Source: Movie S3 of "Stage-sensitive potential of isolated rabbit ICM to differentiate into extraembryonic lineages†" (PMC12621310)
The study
The authors collect rabbit blastocysts fertilised in vivo, remove the outer layer (trophectoderm) by immunosurgery (anti-rabbit serum, then complement, with lysed cells pipetted away), and culture the isolated inner cell mass (ICM) to test its developmental potential.

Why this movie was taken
It is one example from the series of isolated ICMs followed live in culture. It shows a single isolated ICM, unstained, in bright field, in one panel; there is no fluorescent marker and grey levels only reflect how light passes through the sample. It was cultured in RDH medium with 0.3% bovine serum albumin under mineral oil at 38.5°C and 5% CO2, in a PrimoVision time-lapse system. The printed label reads TE_Potent_26, A3; the clock runs from 4 Aug 2020 14:14:11 to 6 Aug 2020 14:54:22, about 48.7 h over 287 frames (about 10 min apart on average). There is no scale bar. The blastocyst stage this ICM came from is not stated for the movie.

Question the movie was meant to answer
How do the size, shape and internal organisation of an isolated ICM change, if at all, during about two days of culture?

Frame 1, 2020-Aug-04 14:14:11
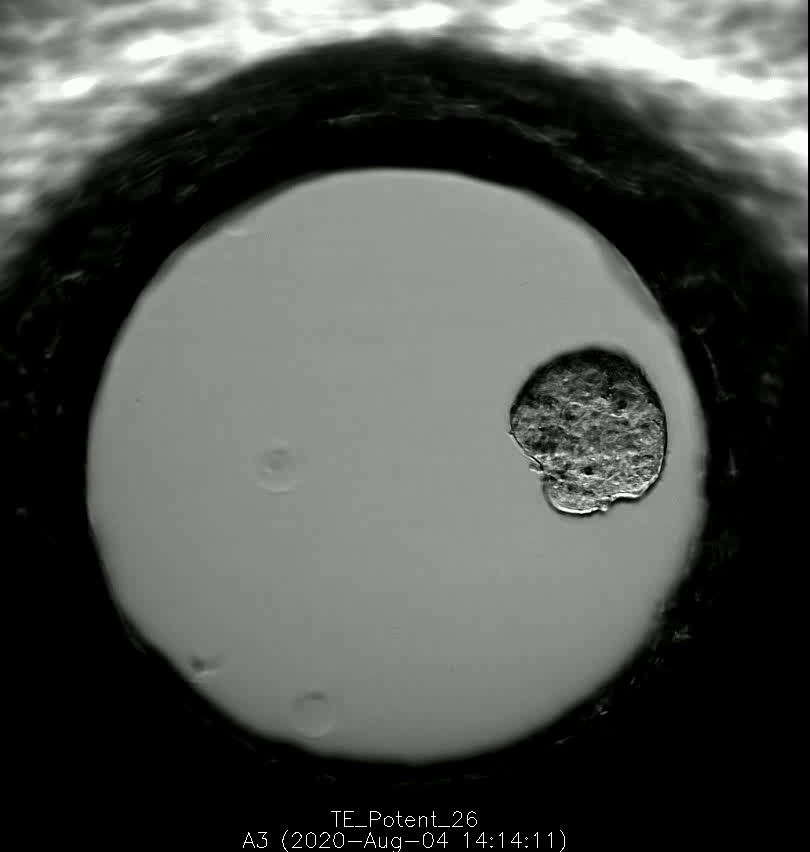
The inner cell mass (ICM) is the blastocyst's pluripotent cluster, which normally gives rise to epiblast, the source of the fetus, and primitive endoderm (hypoblast). In the intact embryo it lies against the polar trophectoderm, an epithelium whose tight junctions and Na⁺/K⁺-ATPase-driven transport draw water in to fill the blastocoel. Immunosurgery exploits that seal: antibody and complement kill the outer cells while the shielded ICM survives. The experiment now asks what these cells do once they become the outside layer. In mouse, early ICMs can rebuild trophectoderm and form a cavity again, whereas older ones tend to cover themselves with primitive endoderm; whether this rabbit ICM keeps such plasticity is open.

At the start, the ICM is a compact, solid-looking mass with no resolvable cavity. Its tightly packed cells scatter light into a dense mottled texture in which individual borders are hard to follow, so cell number and lineage cannot be read. Most of its margin is smooth, suggesting that the cells hold together well, but a smaller lobe bulges out beside a notch. That irregularity probably reflects the recent surgery and pipetting, and the thin tags at the notch may be remnants of lysed trophectoderm. No distinct outer epithelium can be made out yet.

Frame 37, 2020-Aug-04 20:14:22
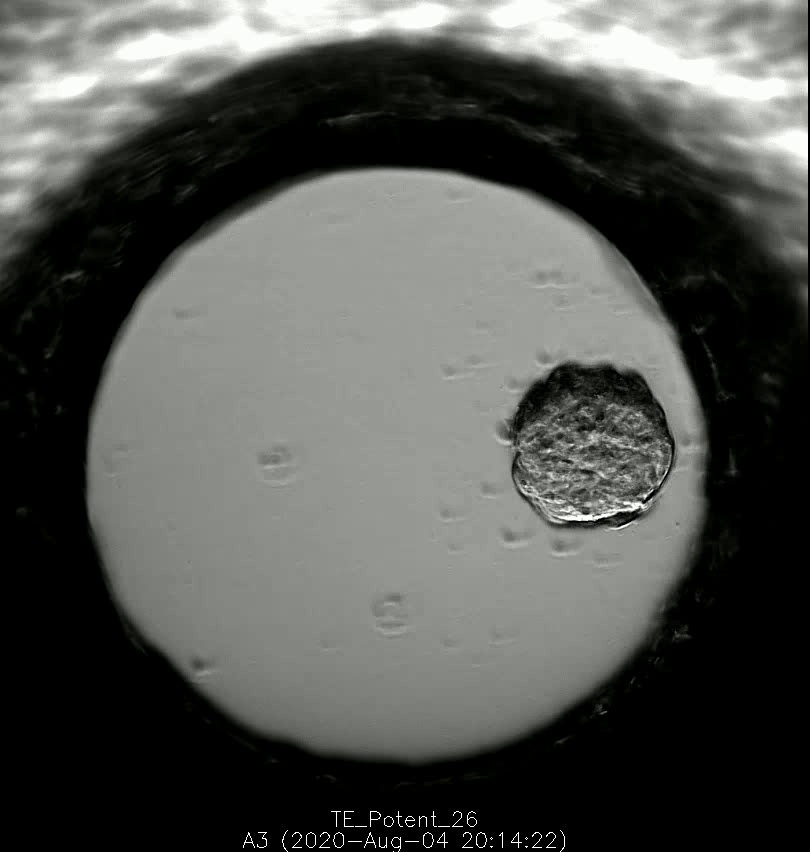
The ICM is recovering a compact, rounded form rather than dispersing, so adhesion between its cells is holding without the trophectoderm. The notch and side lobe are drawn in step by step: the notch grows shallower in each successive view and is nearly gone by 14:44, with the lobe still at the same place. Because it fills in place, the rounding is a real change of shape and not just the lobe turning out of view. Cell adhesion and cortical actomyosin tension, which minimise exposed surface, probably pull the mass together within this half hour, as in other cell aggregates.

The surface stays mobile: shallow bulges appear and subside over the following hours, and at six hours part of the margin is scalloped. Individual surface cells may be rounding up, dividing or rearranging, but no division can be resolved. Small bodies have accumulated around the ICM, possibly shed cells or remnants of lysed trophectoderm, though their origin is uncertain.

The ICM's profile has gained only about one-tenth in area and its interior remains dense, without a visible cavity. If a new sealed, fluid-pumping epithelium is forming, it has not yet collected visible fluid.

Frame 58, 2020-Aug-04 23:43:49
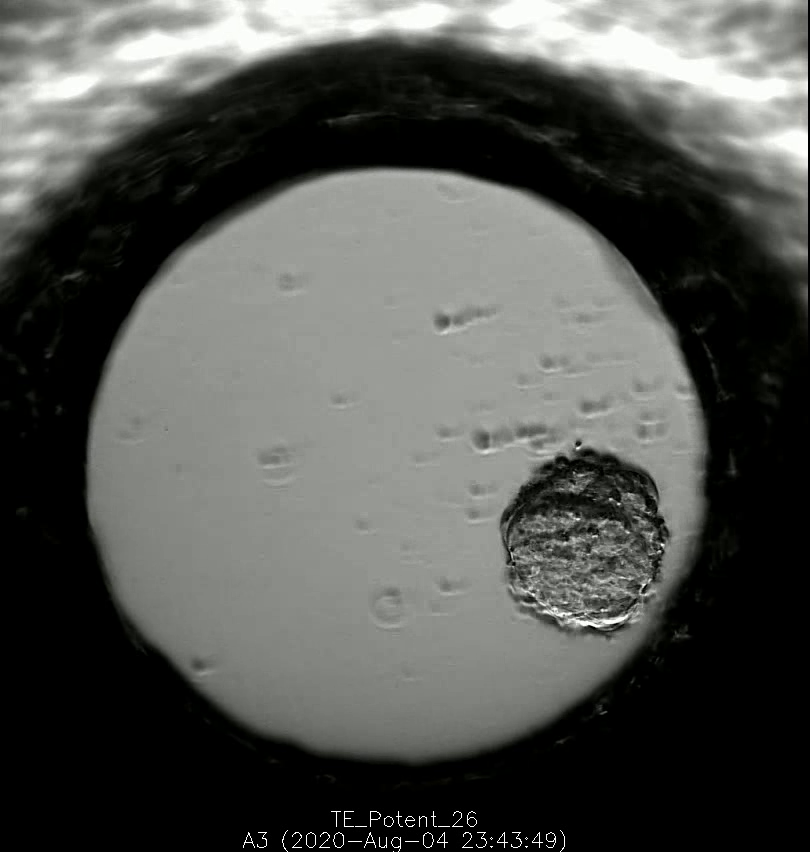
The ICM's outer cells are entering a more active phase of remodelling, while the mass as a whole stays cohesive and solid. Over the first two hours or so, its scalloped edge grows into broad, rounded bulges. At 21:34 and 22:04 a few on the flank facing the well wall are pale and thin-walled, about the size of one or two cells; they are gone by 22:14. Others are most prominent at about 22:34, when the outline is also slightly enlarged, then subside, leaving a finer, ragged margin studded with small granules and projections. The brief, clear bulges are most easily explained as blebs or swollen cells. Some cells may be dying or being shed, perhaps as a delayed effect of complement, but roughness could also accompany division or rearrangement, and bright field cannot separate these.

Short, smooth arcs border parts of the core from about 22:04, which might be flattened surface cells, though no continuous epithelium is evident. The ICM has also shifted along the well and may have rolled, so some bulges could have turned out of view. With no visible cavity, bulges that last only tens of minutes and little lasting growth, nothing yet indicates a sealed, fluid-pumping layer.

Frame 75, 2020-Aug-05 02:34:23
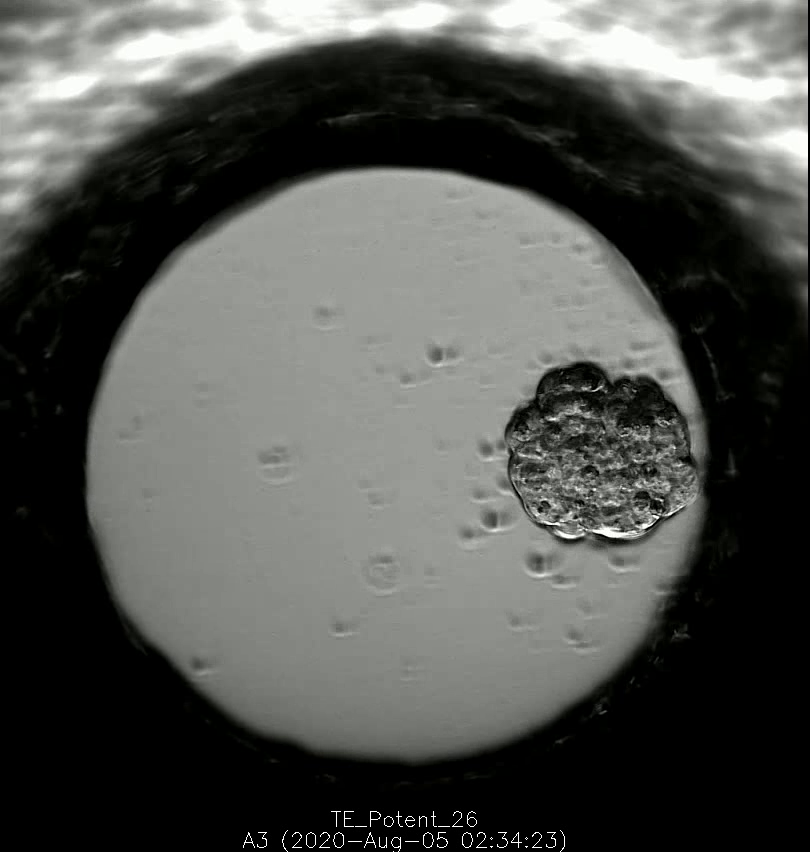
The ICM's ragged surface gives way to a cleaner, cell-bounded margin, so the earlier roughness was not the start of general disintegration. At about 00:44 a single rounded body sits at the edge; by 01:04 a cluster of smaller bodies occupies that side, and by 01:24 the margin there is smoother with tiny specks lying free nearby. A cell that blebbed, broke up and was shed would give this sequence, but the ICM's rolling against the well wall means that the cluster may not be the same body. From about 02:04 most of the margin is smooth and sharply outlined, and by 02:34 it has swollen into rounded lobes separated by clefts, with rounded units also easier to see inside.

The exposed cells are probably doming outward as tension at their free surfaces and adhesion to neighbours shift. This could be an early step toward an outer epithelium, but partial decompaction or mitotic rounding would look similar, and lobes have already come and gone once. The ICM's profile is only slightly larger, partly perhaps from turning, and no cavity is visible, so fluid transport remains undemonstrated.

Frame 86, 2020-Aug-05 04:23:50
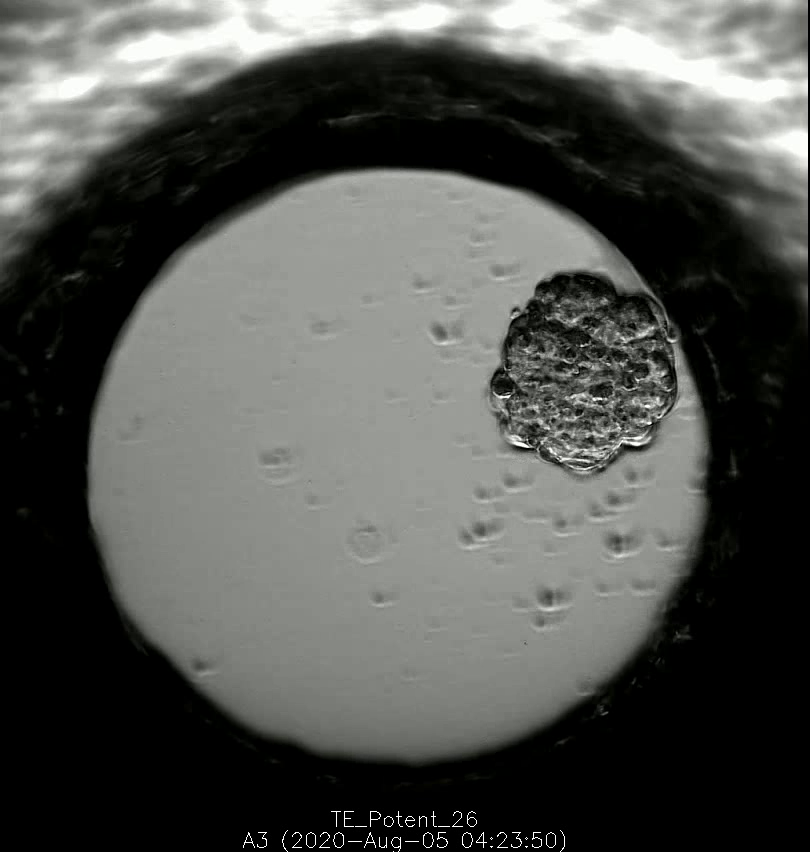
The ICM's surface cells keep their domed, lobed organisation for nearly two more hours, making it more lasting than the earlier transient bulges. The lobes are not fixed, however: the margin is more finely scalloped by 02:54, a larger lobe bulges out at about 03:34, and the clefts then shift again. Cells may be changing shape or neighbours, but the ICM's movement along the wall, probably with some rolling, also brings different faces into profile.

By 04:23 a dark, rounded body sits at the edge, with thin, pale contours beside it and smaller beads nearby. It could be a dying cell being extruded, a rounded mitotic cell or debris picked up by the surface; no division is resolved. Loss of a few cells would be compatible with the cohesion of the rest.

The profile is longer in one direction and at most slightly larger, which turning could explain. The interior stays dense and cellular, so there is still no sign of a sealed outer layer collecting fluid, some 14 hours into culture.

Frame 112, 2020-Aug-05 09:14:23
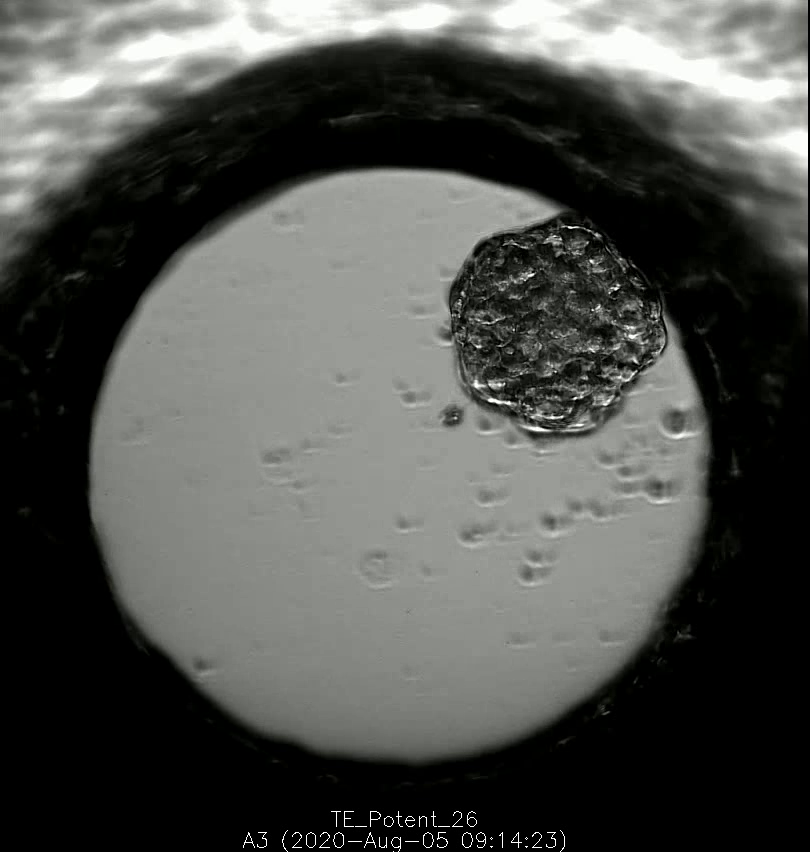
The ICM starts to grow and, at the same time, to divide into a darker core and a coarser, paler rim. Its profile holds steady until about 07:14, then enlarges in nearly every view, gaining about one-quarter in area by 09:14. Over the same two hours the centre darkens while the periphery does not, so that the rim, at first darker than the middle, is now the paler part. Deeper packing of cells in the centre, with looser or spreading cells around it, would do this. Growth over hours fits proliferation, but cell swelling, fluid between cells or some flattening of the mass could contribute.

The outer cells meanwhile smooth into a more continuous surface. The domed lobes flatten by about 05:34, and though shallow scallops return, by 09:14 long stretches of margin are bordered by a thin, smooth contour set off from the coarser interior. Exposed cells are probably spreading and tightening their junctions, as in an early epithelium, but neither polarity nor lineage (trophectoderm or primitive endoderm) can be read. No cavity is visible.

A small clump clings to the margin from about 06:23 and lies free by 09:14, probably shed cells or debris. The dark body seen earlier cannot be followed through the rolling.

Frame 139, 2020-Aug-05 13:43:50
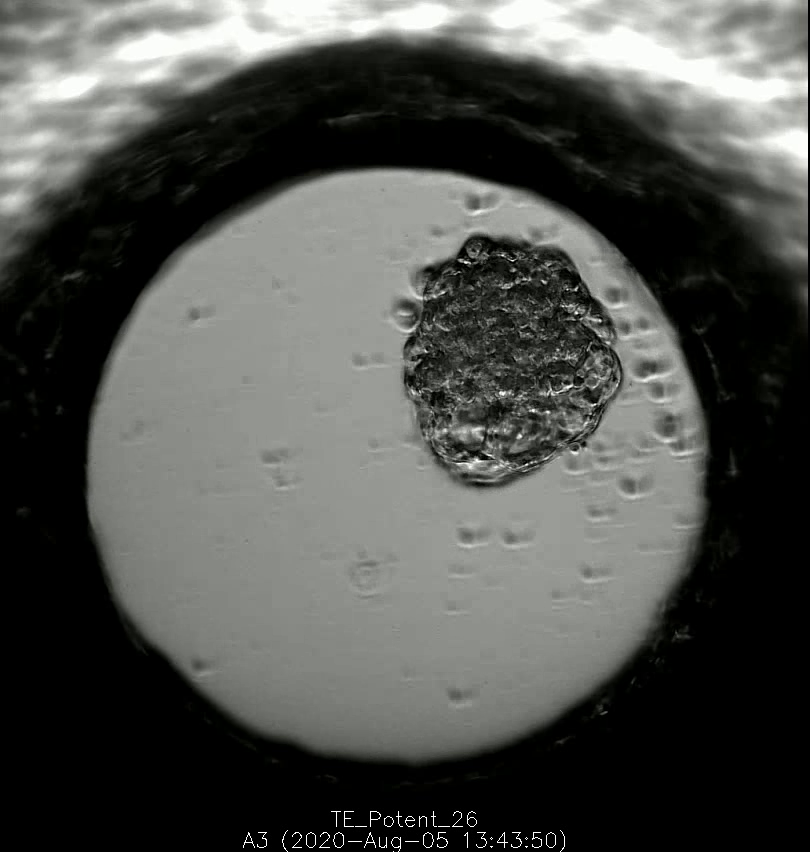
The ICM is separating into a dense core and pale, thin-walled zones, the first clear hint in this movie that fluid may be collecting beneath an outer layer. A pale patch shows on the flank facing the wall by 09:34, before small protrusions form near the lower margin, and by 10:54 it is a broad, translucent compartment with a second outgrowth on the opposite flank. At 12:14 one is a slack, angular, sheet-bounded pocket. It is gone from view by 12:34, and the profile shrinks by about one-seventh in area, so the first pockets seem to have drained or folded back. A new pale region then forms at the lower pole, slack at 13:24 and enclosed by a smoother, rounded contour at 13:43, with a smaller compartment beside it.

The dense core keeps nearly the same area as at 09:14 while the whole profile is larger, so the gain lies in the rim. Surface cells may be spreading into an epithelium that seals and moves ions, drawing in water. Swollen or dying cells, or a loosening sheet, could look similar, and rolling prevents me from following one pocket throughout. Trophectoderm and primitive endoderm cannot be told apart here. Elsewhere the margin is lobed again, so the smoothing at 09:14 was not a stable, complete covering.

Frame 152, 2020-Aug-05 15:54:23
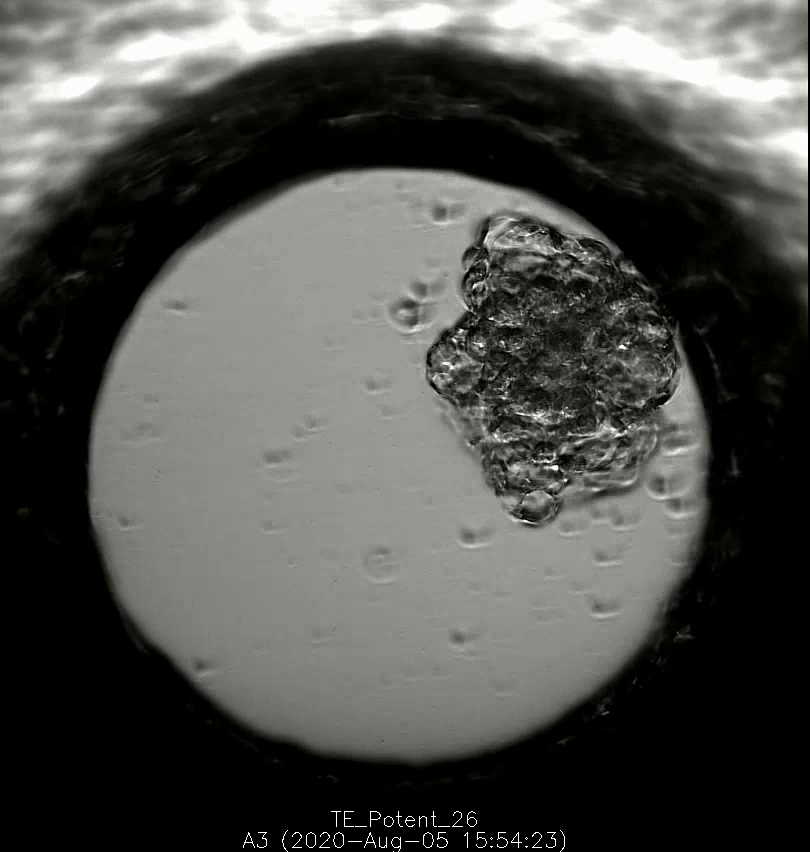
The ICM now carries several thin-walled, pale compartments around its dense core, strengthening the case for local fluid accumulation but not yet showing a common cavity. The lower pole's pocket becomes squared by 14:03 and is no longer distinct at 14:23, when a clear dome protrudes there instead. That dome is a nearly spherical, translucent vesicle by 14:43 to 15:14, then merges into the outline; a smaller rounded body occupies the tip at 15:54. By 15:34, other blisters line the upper pole and both flanks.

Patches of surface epithelium may be sealing and pumping separately, each trapping its own fluid. In mouse embryos, many microlumens between cells coarsen into one blastocoel by exchanging fluid (PMC8445475); no such merging can be followed here. The clear vesicle could equally be a large bleb or a swollen, dying cell.

The profile gains about one-fifth, mostly between 14:03 and 15:34, while the dense core keeps its area. The growth therefore lies in the rim and its outgrowths, as expected if fluid rather than core cells is being added, with spreading or turning possibly contributing. By 15:54 blurred, slack folds hang from the lower flank, partly out of focus, so some pockets may have leaked or collapsed.

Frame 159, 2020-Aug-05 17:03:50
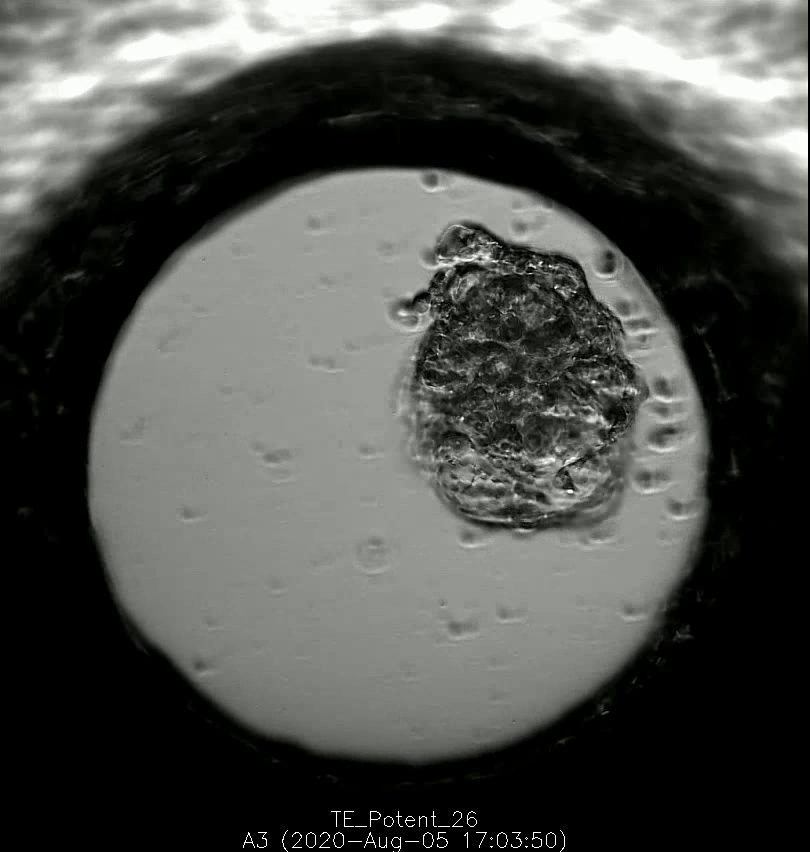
The ICM's separate blisters are giving way to a more continuous outer layer, with one broad pale zone capping the lower pole of the dense core. The vesicle at the lower tip becomes pointed by 16:03 and is faint and out of focus by 16:23. Nearby slack folds are replaced, from 16:43, by a pale region marked off from the core by a sharp seam, and by 17:03 a smooth, rounded contour bounds it. The vesicle on the flank away from the wall is clear at 16:14, smaller at 16:23, rounded again by 16:43, and gone from the outline by 17:03.

Surface cells are probably spreading and joining into a sheet that lifts off the core, with small fluid pockets perhaps merging beneath it. The profile gains roughly one-eighth in area by 16:54, nearly all of it pale rim around a core of much the same size, then gives some back by 17:03. That suggests modest filling of a rim that is still slack, as the folds along the flank show. But the ICM also moves away from the wall between 16:54 and 17:03 and may have rolled, hiding blisters rather than absorbing them. The pale zone still contains folds, so it is not yet a clear cavity.

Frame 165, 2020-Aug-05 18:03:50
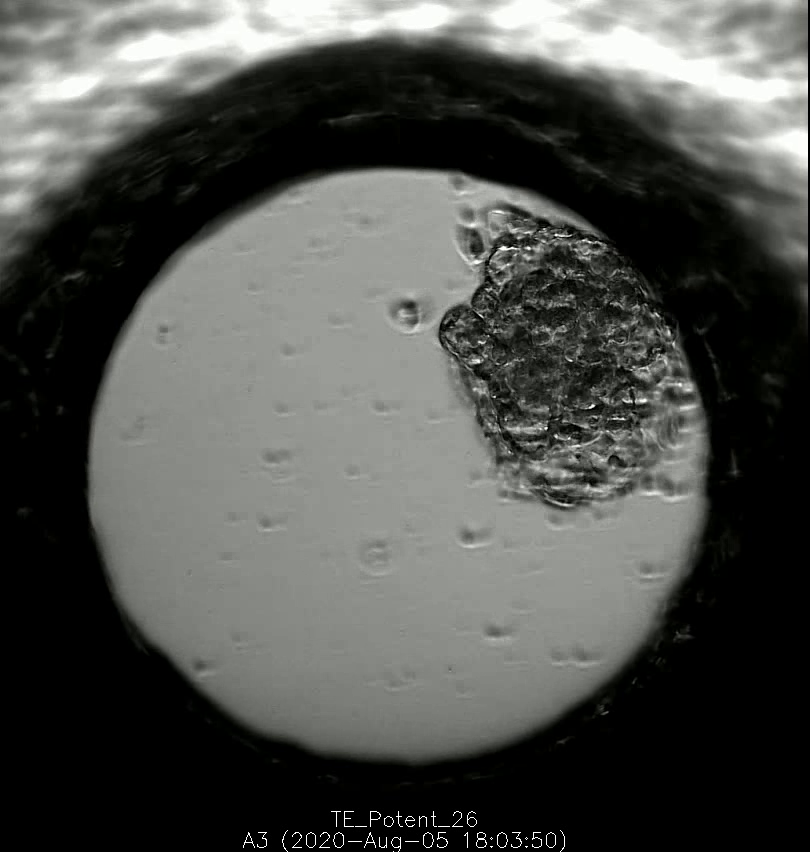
The ICM's pale cap fails to inflate into a cavity, which weakens the idea that blisters were merging beneath a lasting, continuous layer. The cap is broad and squared at 17:14, then narrows, and between 17:03 and 17:34 the whole profile loses about one-seventh of its area before regaining part of it. By 17:43 the cap is a folded lobe set off from the core by a notch, and by 18:03 it is a ragged, partly blurred fringe. If the cap held fluid, it probably leaked through an incomplete seal and the sheet went slack. Rolling could also have turned a smoother face away, since the ICM shifts back against the wall after 17:43.

On the flank away from the wall, a rounded lobe is distinct by 17:54 and remains at 18:03. Its textured interior fits a group of cells or a small lined vesicle. An elongated body lifts off the upper flank from 17:14, points outward on a short attachment at 17:34 and lies beside the mass by 18:03, so at least one cell or fragment is probably being shed. A rounder bead nearby was already lying free before this interval and is only touched by the ICM as it moves.

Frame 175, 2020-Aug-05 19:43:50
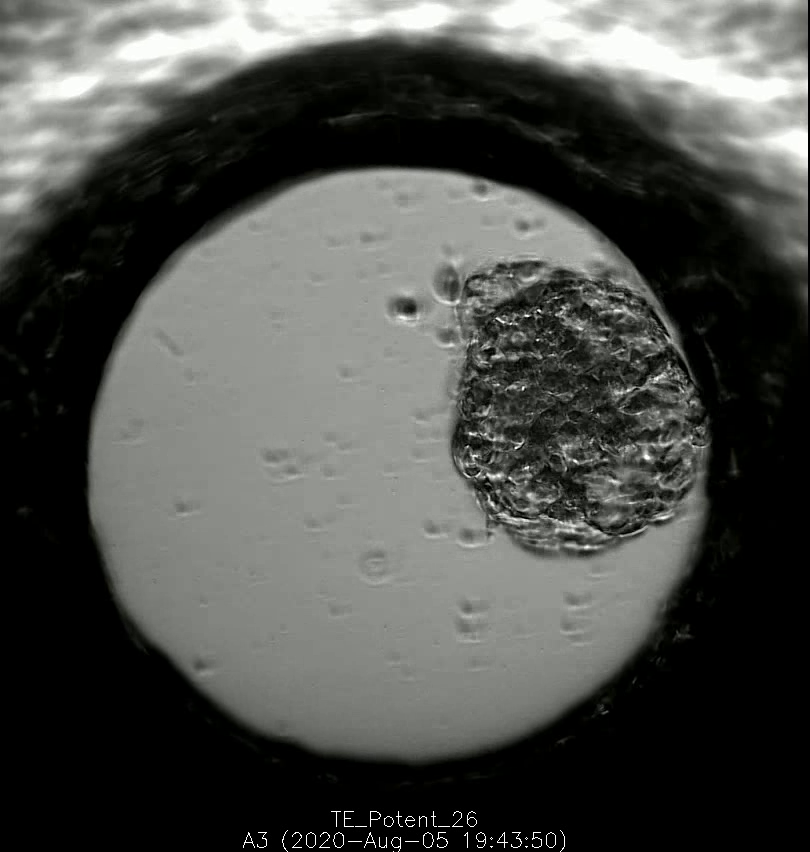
The ICM is again forming local, thin-walled compartments, so the collapse of the lower cap did not end this behaviour. At 18:23 a pale vesicle bulges from the upper pole. A lobe stays there but looks denser at 18:54, then is a clear, rounded vesicle at 19:23. By 19:43 a low, angular pale cap covers that pole, set off from the core by a seam. Surface cells may be sealing over a small fluid pocket that fills, leaks and slackens, but a change in focus or orientation could also alter its clarity.

The side lobe is gone from the outline by 19:43, and the profile is shorter and broader, with a smoother flank. Surface tension and spreading outer cells could round the mass this way. However, the ICM slides along the wall after 19:23 and may have rolled, so lobe absorption or growth cannot be claimed. The core remains dense, without a common cavity.

